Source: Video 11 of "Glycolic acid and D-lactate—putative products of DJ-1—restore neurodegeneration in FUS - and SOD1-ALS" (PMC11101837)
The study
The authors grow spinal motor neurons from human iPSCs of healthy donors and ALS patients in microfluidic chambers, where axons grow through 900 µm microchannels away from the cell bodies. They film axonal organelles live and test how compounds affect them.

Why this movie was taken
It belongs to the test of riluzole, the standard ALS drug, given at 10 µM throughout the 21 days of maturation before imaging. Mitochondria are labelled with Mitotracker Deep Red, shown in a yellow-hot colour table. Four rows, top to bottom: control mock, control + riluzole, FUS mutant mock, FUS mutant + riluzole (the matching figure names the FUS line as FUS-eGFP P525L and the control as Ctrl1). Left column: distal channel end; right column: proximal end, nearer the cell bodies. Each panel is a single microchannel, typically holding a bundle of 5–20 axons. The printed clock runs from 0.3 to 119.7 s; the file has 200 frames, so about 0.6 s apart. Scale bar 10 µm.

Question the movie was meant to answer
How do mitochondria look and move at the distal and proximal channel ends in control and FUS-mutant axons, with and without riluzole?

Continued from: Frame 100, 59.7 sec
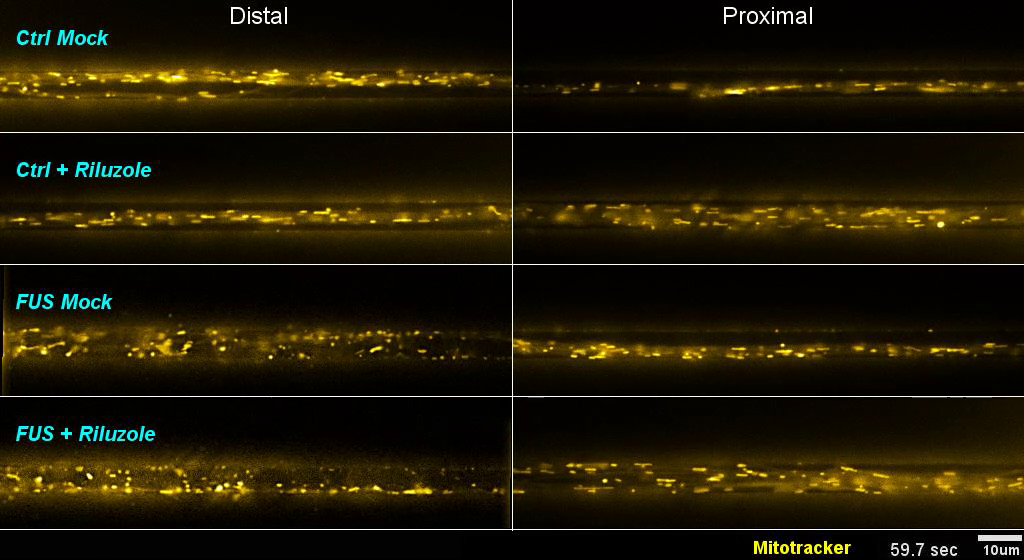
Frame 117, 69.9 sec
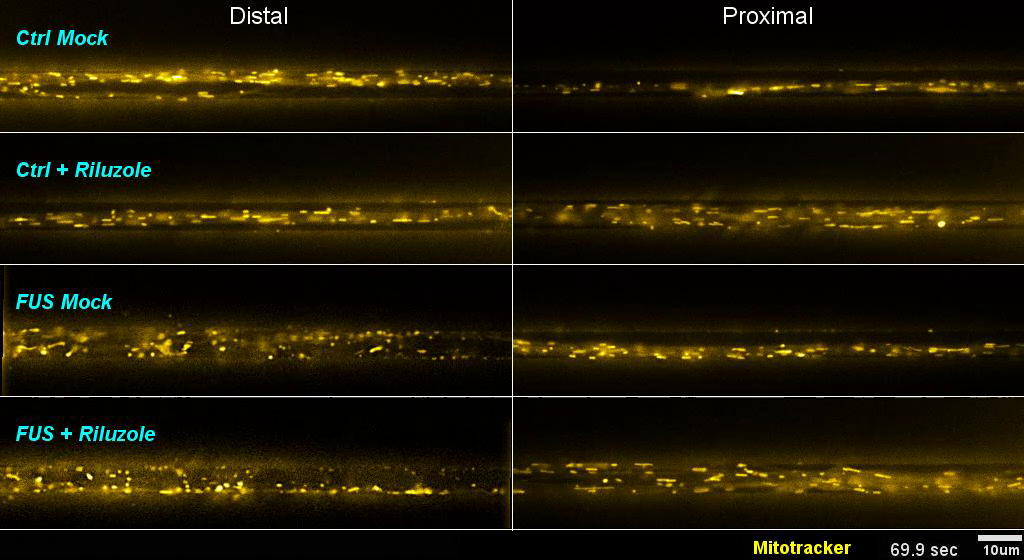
Motors make long runs in several conditions over these 10 s. In the distal mock control, a mitochondrion leaves a dense group, travels about 10 µm at 1.4 µm/s and then turns back by about 3 µm. In distal riluzole-treated control axons, the long rod covers another 7 µm and pauses again. Proximally, a mitochondrion that has already passed the large round body moves about 10 µm further along the lower edge of the bundle, while the body stays in place.

In proximal FUS-mutant axons, a mitochondrion covers about 14 µm without riluzole, at 1.5 µm/s, and another about 13 µm with riluzole, at 1.3 µm/s, past rods that keep their spacing and tilt.

Distal FUS-mutant dots hold their positions under both treatments. Without riluzole, one slender curved mitochondrion that reached toward a round neighbour begins to draw back, by about 1 µm. Lost anchorage or separation of two touching organelles would explain this; fission is possible but unproven. Axonal mitochondria in Drosophila undergo about 0.05 fusion and fission events per minute each (PMC4705540), so most dots probably formed well before filming. Riluzole shows no visible rescue.

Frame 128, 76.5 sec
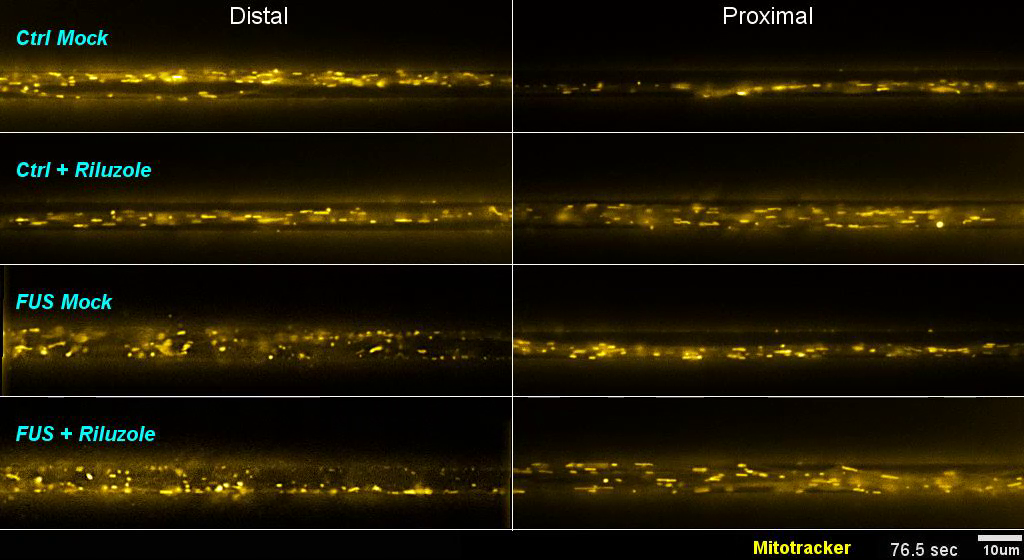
Motors start new runs in control axons. In distal riluzole-treated axons, a mitochondrion that had waited in the middle of the bundle sets off and covers about 11 µm at 2 µm/s, while the long rod moves about 6 µm the opposite way. Proximally, another runs about 10 µm at nearly 2 µm/s before stopping, and the large round body shifts by at most about 0.5 µm, consistent with tethering.

In the proximal mock control, a dense cluster loses about a third of its brightest area. Organelles moving apart or shifting in focus would explain this, and it gives no sign of lost membrane potential, since neighbouring mitochondria do not dim with it.

Proximal FUS-mutant mitochondria keep running, about 8 µm without riluzole and 9 µm with it, both at about 1.3 µm/s. Distal FUS-mutant dots keep their arrangement, even in the least crowded stretches, where hidden traffic is unlikely. Without riluzole, the slender curved mitochondrion draws back by almost another micrometre, leaving a clear gap to its round neighbour. With riluzole, the thin rod shifts by 2-3 µm along its axon, so an attempted movement ends after a short distance. Riluzole still shows no visible rescue.

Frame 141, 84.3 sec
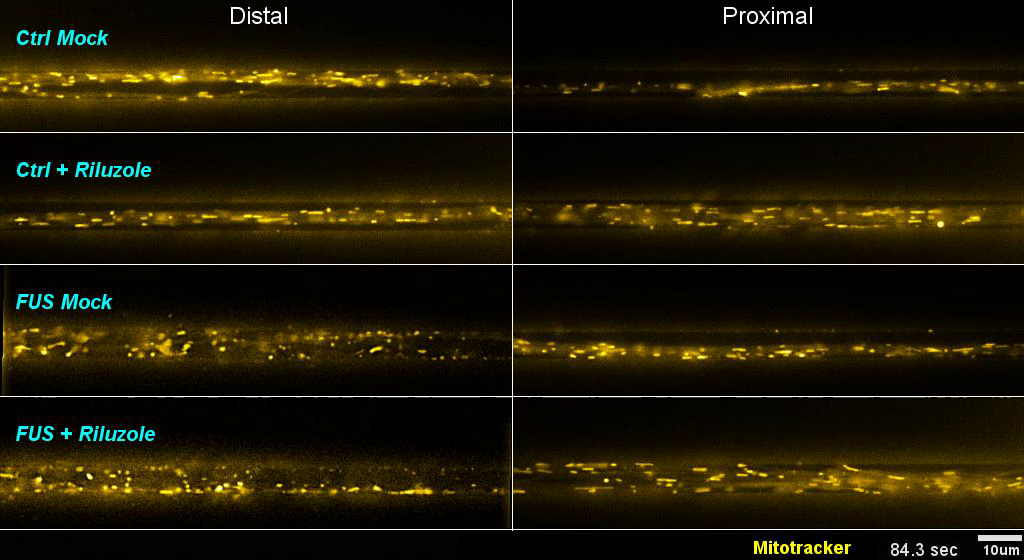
Motors drive fast runs in distal riluzole-treated control axons: one mitochondrion covers about 19 µm in 7.8 s, over 2 µm/s, a second joins it for about 11 µm in the same direction, and the long rod reaches the end of the field going the other way. That rod has crossed nearly 90 µm since the first frame, pausing twice, which shows how far one mitochondrion can be carried among docked ones.

Proximally, two short mitochondria beyond the large round body, separate at 76 s, now look like one slightly tilted profile. The farther one moved about 2 µm to overlap its neighbour; fusion is not shown. In the proximal mock control, the dense cluster brightens and lengthens for a few seconds, then shrinks, which favours organelles passing or shifting in focus over swings in membrane potential.

Proximal FUS-mutant axons with riluzole carry one mitochondrion about 10 µm and another about 8 µm. Without it, the earlier runner slows and stops, and a gap opens in a row of aligned rods. Distal FUS-mutant dots keep their arrangement; with riluzole, one rod at the edge of the field slips by about 2 µm. Riluzole shows no visible rescue of shape or sustained runs.

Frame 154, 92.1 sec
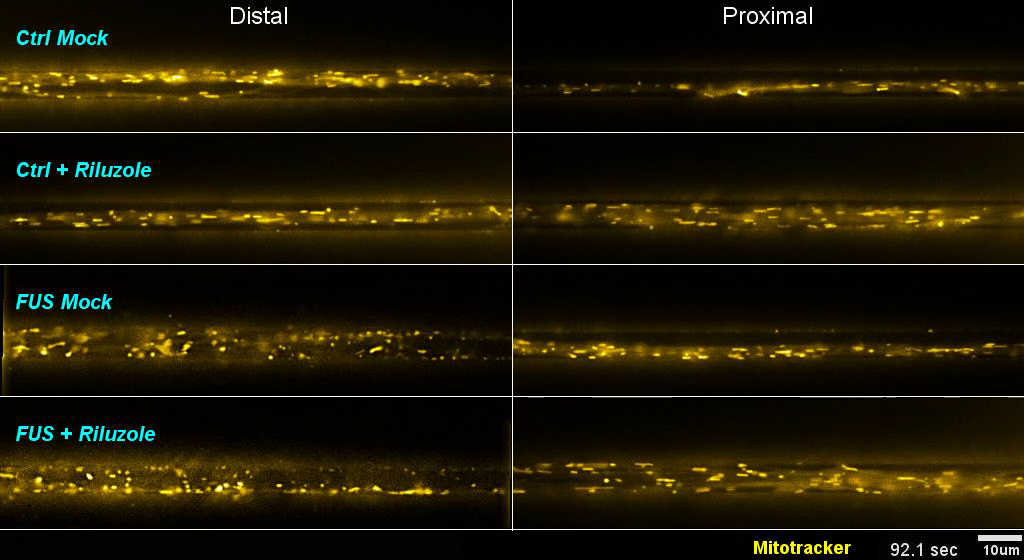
Motors pull a mitochondrion along the lower edge of the proximal bundle in riluzole-treated control axons. It moves about 6 µm away from the large round body in 7.8 s, about 0.8 µm/s. Most neighbours stay put, so drift is unlikely. The round body keeps its place but starts to dim, probably because it leaves the focal plane or loses a partner that had overlapped it. Distally, the fast runner covers another 13 µm at 1.6 µm/s, and a further mitochondrion sets off behind it in the same direction.

Proximal FUS-mutant axons with riluzole carry a dim mitochondrion about 16 µm, close to 2 µm/s. Without it, the gap in the row of aligned rods closes within a few seconds, leaving a nearly continuous row. Short transport or an axon flexing could align them, and fusion is not shown.

Distal FUS-mutant dots again hold position and shape under both treatments, and the thin riluzole-treated rod slips back to where it had been. Without visible rescue distally, the contrast within mutant channels is the clearest result: long runs proximally, short tethered movements at most distally.

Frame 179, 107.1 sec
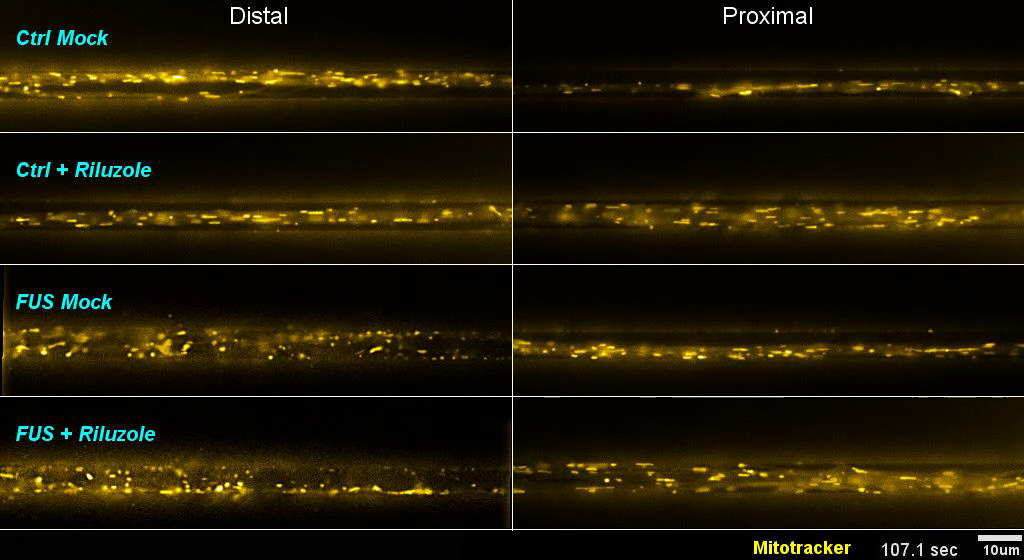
Motors make the longest steady run of this stretch in distal riluzole-treated control axons: a small mitochondrion covers about 31 µm in 15 s, roughly 2 µm/s, threading past docked rods without a stop, while the earlier fast runner covers about 14 µm more and leaves the field. Chronic riluzole clearly permits sustained transport.

In proximal riluzole-treated control axons, the large round body fades in place over about 10 s as a rod comes to lie beside it. Moving out of focus or breaking up could explain this; Mitotracker alone cannot tell a mitochondrion from mitochondrial material in a lysosome.

Proximal FUS-mutant axons with riluzole carry a dim mitochondrion about 18 µm at 1.2 µm/s, and another follows by about 10 µm. Without riluzole, the row of aligned rods is nearly continuous over roughly 12 µm, with a small gap that opens and closes again near 103 s, so neighbours are being nudged and not fused.

Distal FUS-mutant dots and curved mitochondria keep their positions under both treatments, apart from another short excursion of the thin riluzole-treated rod. With runs going on elsewhere, their stillness supports reduced distal motility, and riluzole has not visibly reversed it.

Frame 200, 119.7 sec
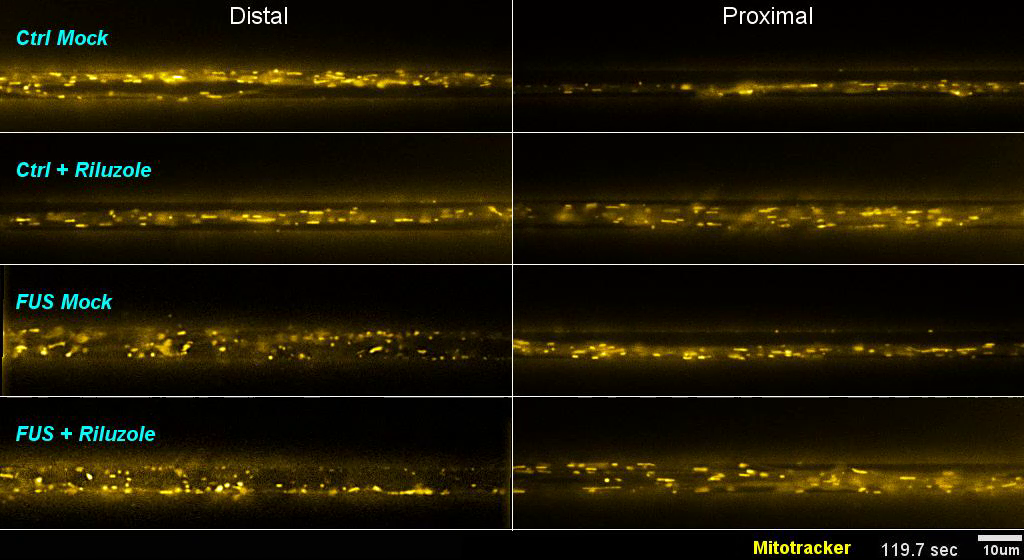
Motors carry the small mitochondrion in distal riluzole-treated control axons onward to the end of filming. It covers about 22 µm in 12.6 s, at 1.7-1.8 µm/s, including a passage through a crowded group from which it emerges past docked neighbours. Transport there therefore persists for the whole two minutes after chronic riluzole. In the distal mock control, mitochondria slide several micrometres out of a dense group at about 0.5 µm/s.

Proximal FUS-mutant axons with riluzole still move one mitochondrion about 8 µm, at 0.7 µm/s. Without it, a small gap reopens in the row of aligned rods. Rods temporarily lined up in one or several axons would explain this better than lasting fusion.

Distal FUS-mutant dots and curved mitochondria hold their positions and shapes to about 120 s under both treatments; without riluzole, only a very dim profile creeps by a few micrometres, at about 0.5 µm/s. With control and proximal mutant runs throughout the movie, reduced distal motility in the mutant is now well supported, but these are single channels. Riluzole shows no visible rescue of shape or traffic, and the cause of the distal defect remains open.

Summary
Motor neurons supply distant axon segments by docking most mitochondria and moving a minority along microtubules with kinesin and dynein; fission and fusion set their length. Docked mitochondria dominated every condition. In the distal mock control, one rod ran at about 1.1 µm/s from the first frame until it stopped beside a docked mitochondrion near 18 s, and others moved both ways later. In distal riluzole-treated control axons, one rod crossed nearly 90 µm between 0.3 and about 82 s, at roughly 1.2 µm/s between pauses, while others ran the opposite way at 1.6-2.6 µm/s, the last until 119.7 s. Proximal FUS-mutant axons also transported throughout: without riluzole, runs of 25-55 µm went both ways at 0.9-1.4 µm/s; with riluzole, single mitochondria covered 70-90 µm at 1.4-1.6 µm/s, mostly one way. Distal FUS-mutant mitochondria were mostly dots or short rods from the first frame, and nearly all kept their places to the end under both treatments. The dots therefore formed before filming.

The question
The movie answers this for these channels. Distal FUS-mutant mitochondria are shorter (median about 1.6 µm, against 2-2.8 µm in the other panels) and almost arrested; control distal axons and proximal mutant axons keep rods and long runs. Distally, the mutant shows only very dim profiles creeping at about 0.5 µm/s without riluzole, and slow creep or 1-3 µm shuttling with it. Riluzole visibly rescues neither shape nor motility, and does not stop control transport. Earlier work on FUS-mutant motor neurons likewise found distal arrest, shorter mitochondria and loss of distal membrane potential with normal proximal motility (PMC5780468). Proximal differences between conditions are not resolved: the proximal mock control showed mainly slow movement, less than the proximal mutant channels. With single channels, the movie cannot exclude modest riluzole effects or explain the distal defect.

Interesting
1. A large, bright, round body in proximal riluzole-treated control axons wobbles by less than 0.5 µm for about 85 s, then fades in place by about 100 s. It could be a swollen mitochondrion, a cluster or one in a lysosome, and may have left focus. Its fading is clear, its identity is not. Co-labelling with LAMP1 and a matrix marker would test this.

2. In distal FUS-mutant axons without riluzole, a slender curved mitochondrion draws back about 3 µm from a round neighbour between about 58 and 120 s. Fission, lost anchorage or separation of touching organelles could explain it. The retraction is clear, its cause is not; sparse labelling with photoactivatable matrix protein would show whether the two shared a matrix.

3. In distal FUS-mutant axons with riluzole, a thin rod repeatedly shuttles by 1-3 µm and returns. Motors may still pull on a tethered mitochondrion there, or the axon may flex. Confidence is moderate for the shuttling, low for mechanism. Syntaphilin knockdown would show whether excess anchoring holds the distal mutant mitochondria.

